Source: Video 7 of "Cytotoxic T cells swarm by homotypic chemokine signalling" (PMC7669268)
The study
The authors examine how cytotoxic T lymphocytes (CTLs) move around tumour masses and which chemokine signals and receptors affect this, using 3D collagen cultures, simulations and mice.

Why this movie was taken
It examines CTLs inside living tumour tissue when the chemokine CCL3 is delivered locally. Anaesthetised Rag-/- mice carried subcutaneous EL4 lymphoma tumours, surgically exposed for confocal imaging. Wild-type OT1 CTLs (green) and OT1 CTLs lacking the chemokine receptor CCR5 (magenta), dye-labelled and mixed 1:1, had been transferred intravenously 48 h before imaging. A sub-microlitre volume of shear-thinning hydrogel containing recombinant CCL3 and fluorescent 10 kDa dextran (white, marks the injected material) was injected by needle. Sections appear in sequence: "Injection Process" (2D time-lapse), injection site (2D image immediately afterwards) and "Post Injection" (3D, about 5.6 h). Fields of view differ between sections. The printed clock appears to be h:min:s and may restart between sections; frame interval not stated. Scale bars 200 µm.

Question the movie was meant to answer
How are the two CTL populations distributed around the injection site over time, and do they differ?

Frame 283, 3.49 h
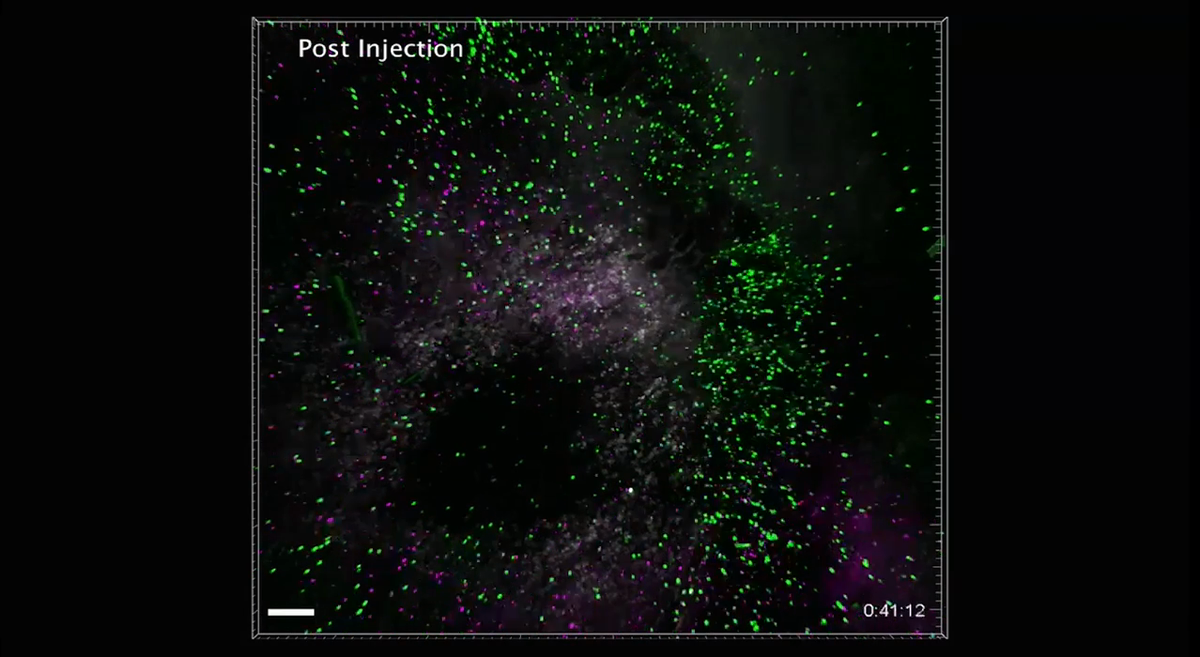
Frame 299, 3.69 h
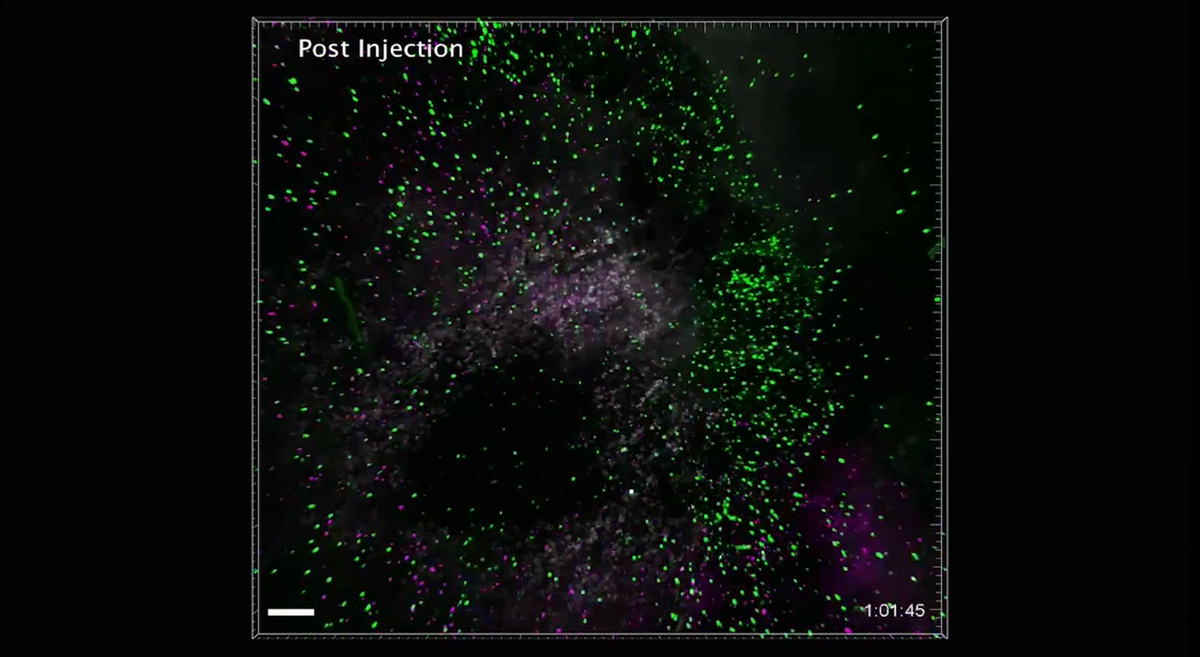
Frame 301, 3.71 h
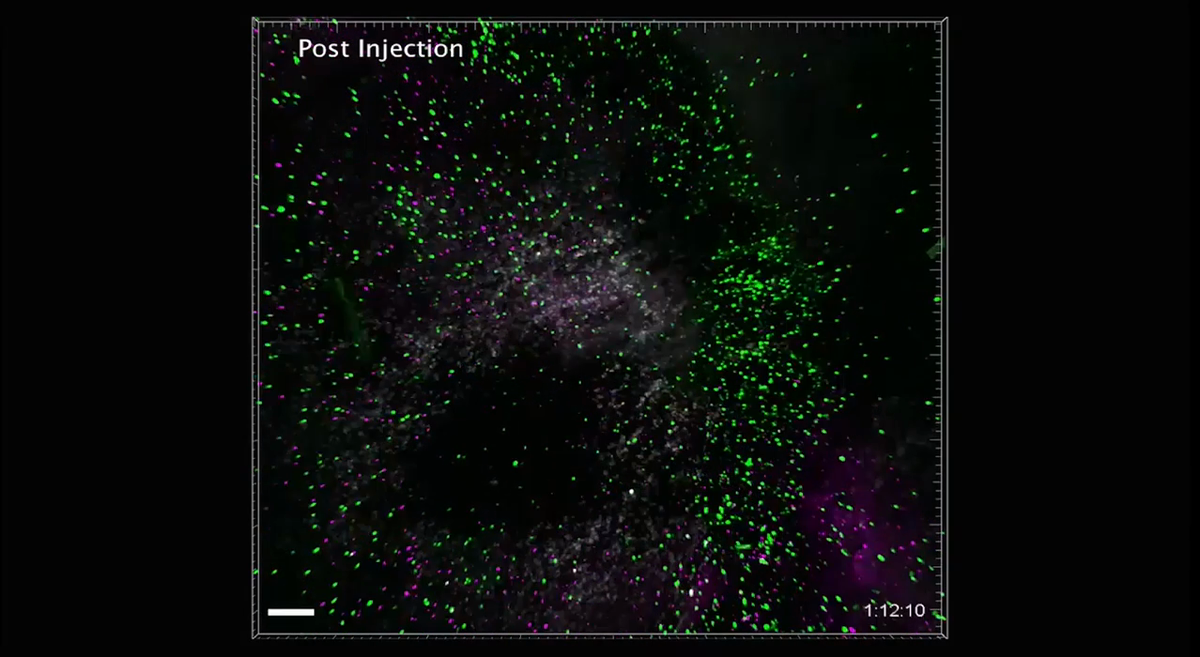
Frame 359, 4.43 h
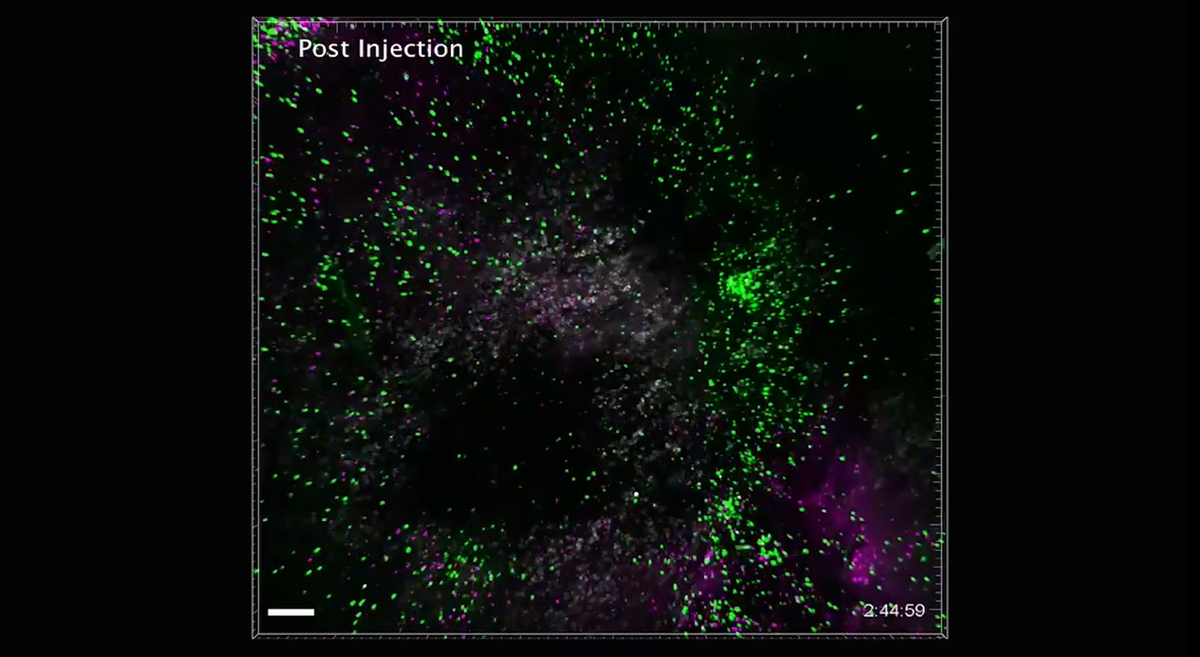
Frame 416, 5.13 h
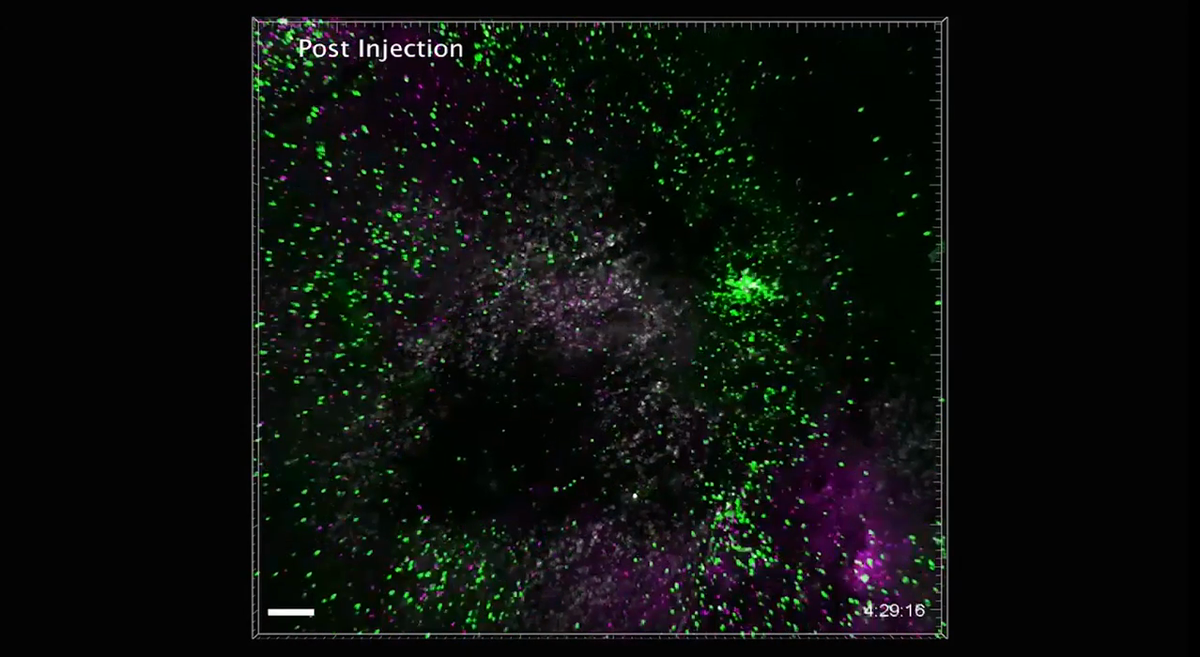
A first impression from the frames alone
CTLs gather outside the depot while its core shows no clear net gain. Seen: both wild-type foci lie outside the bright mottled dextran, and neither genotype clearly builds up in the core over about 5.6 h. A simple attractant sink would be expected to draw cells inward. Inference: CTLs may lose direction where CCL3 saturates or desensitises CCR5. Gel may also block movement physically, CCL3 may have left the gel, or the foci may have their own source. Known: high chemokine doses can desensitise receptors and flatten directional sensing. Scattered light in the core could hide cells.

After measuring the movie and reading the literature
T cells gather beside, not inside, injected patch
After a gel carrying a T-cell attractant was injected into one mouse tumour, normal killer T cells clumped beside the dye-marked patch and not in it, but the patch's bright centre was nearly empty of them from the first image, so the movie cannot tell why.

What cannot be tested comes first: there is one mouse, one movie, no blank gel, no dose series, no map of CCL3 and no receptor staining. The cause is therefore open.

The observation holds. Both wild-type foci named by the first reader lie outside the dextran, and wild-type cells do not build up in its bright core (0.11 to 0.06% of area). The emptiness is not chance placement: of 500 random positions for the core mask, only 4 held as few wild-type cells early and 11 late. Synthetic cells of normal brightness placed in the core were recovered, so a large hidden build-up is unlikely; dim cells could be missed.

Two measurements weaken the proposed meaning. First, the gap was there at time 0, with a dense wild-type band already beside it. Second, the main focus sits at one spot, fixed from about 24 minutes, where density more than doubles; the other focus is weak and wanders. A stop-line around a saturating source would more naturally give a rim. In favour of attraction followed by arrest, the upper band moved about 100 µm nearer the depot and halted about 220-240 µm away, with drift excluded. Its lower half barely moved. Area changes in other zones are uncertain because whole-field green area varies between 1.6 and 3.5%.

Dextran is also a poor guide to the source. Its diffuse signal fell by about two thirds within 50 minutes, leaving fixed speckle, probably trapped or ingested dye (inference). In collagen, 10 kDa dextran does not copy the gradients of two other chemokines.

A simple barrier is unlikely, since spots in the CCR5-/- channel lie inside the dextran at all three printed times, with bleed-through not excluded. The authors invoke desensitisation near cognate tumouroids in culture, yet T cells enter non-cognate CCL3-secreting tumouroids deeply, at a much lower dose than the gel's 10 µg/ml.

The paper prints this geometry in Figure 5-figure supplement 3C but plots only whole-field numbers. What is left as new is a measured, unremarked gap that predates the response. The mechanism is already the authors' own for culture and is known for neutrophil swarms. Blank gel against labelled CCL3 at several doses, imaged from before injection, would decide it.

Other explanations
1. CCR5 desensitisation or saturation near the source (about 15%). FOR: 10 µg/ml CCL3 loaded versus about 1-2 ng/ml from secreting tumour cells; the authors invoke it in culture and their simulation; upper band stops short. AGAINST: gap present at time 0; fixed spot and not a rim; lower half of the band barely moved (357 to 333 µm); WT area near the depot fell on north and south sides (subject to global fluctuation); non-cognate CCL3-secreting tumouroids are infiltrated deeply, at lower dose. Receptor state untested.
2. Foci with their own source: local CTL-CTL recruitment, vessel or damaged spot (about 15%). FOR: fixed site, one dominant spot; a mixed cluster exists before the main injection. AGAINST: tumour drawn as non-cognate; no source seen.
3. Physical barrier or damaged tissue (about 7%). FOR: nearly empty dark void beside the depot. AGAINST: some WT cells and CCR5-/- spots lie inside dextran. Blank gel untested.
4. Optical hiding as the sole cause (about 3%). Spike-in rejects it for normally bright cells, not for dim ones.

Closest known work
Nearest: PMC7669268 (source; opened): prints this picture and proposes desensitisation near cognate tumouroids in culture. Left as new: the distance-resolved measurement in the gel experiment, and the warning that the gap is there at time 0.
PMC9038224 (opened; review): neutrophils desensitise attractant receptors through GRK2 and stop in swarms; different cell and receptors, no injected depot.
PMC9234131 (opened): dextran versus CCL19/CCL21 gradients in collagen; dendritic cells, CCR7.
PMC4732661, PMC3049560 (search openings only): movement away from S1P or CXCL9 in tumour cells.

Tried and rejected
Spot counts: saturate where cells merge (upper focus 28 to 24 spots while green intensity rose 33 to 81). Magenta maps of a check: false rings at green foci, discarded. A check: no output. Drift as cause of the inward shift: rejected. Full concealment of bright WT cells: rejected. My first claim that the right band conserved its area is narrowed: whole-field area fluctuates too much. Treating the lower focus as equal to the upper: dropped. Cell tracking not attempted (about 10 min steps, dense cells).

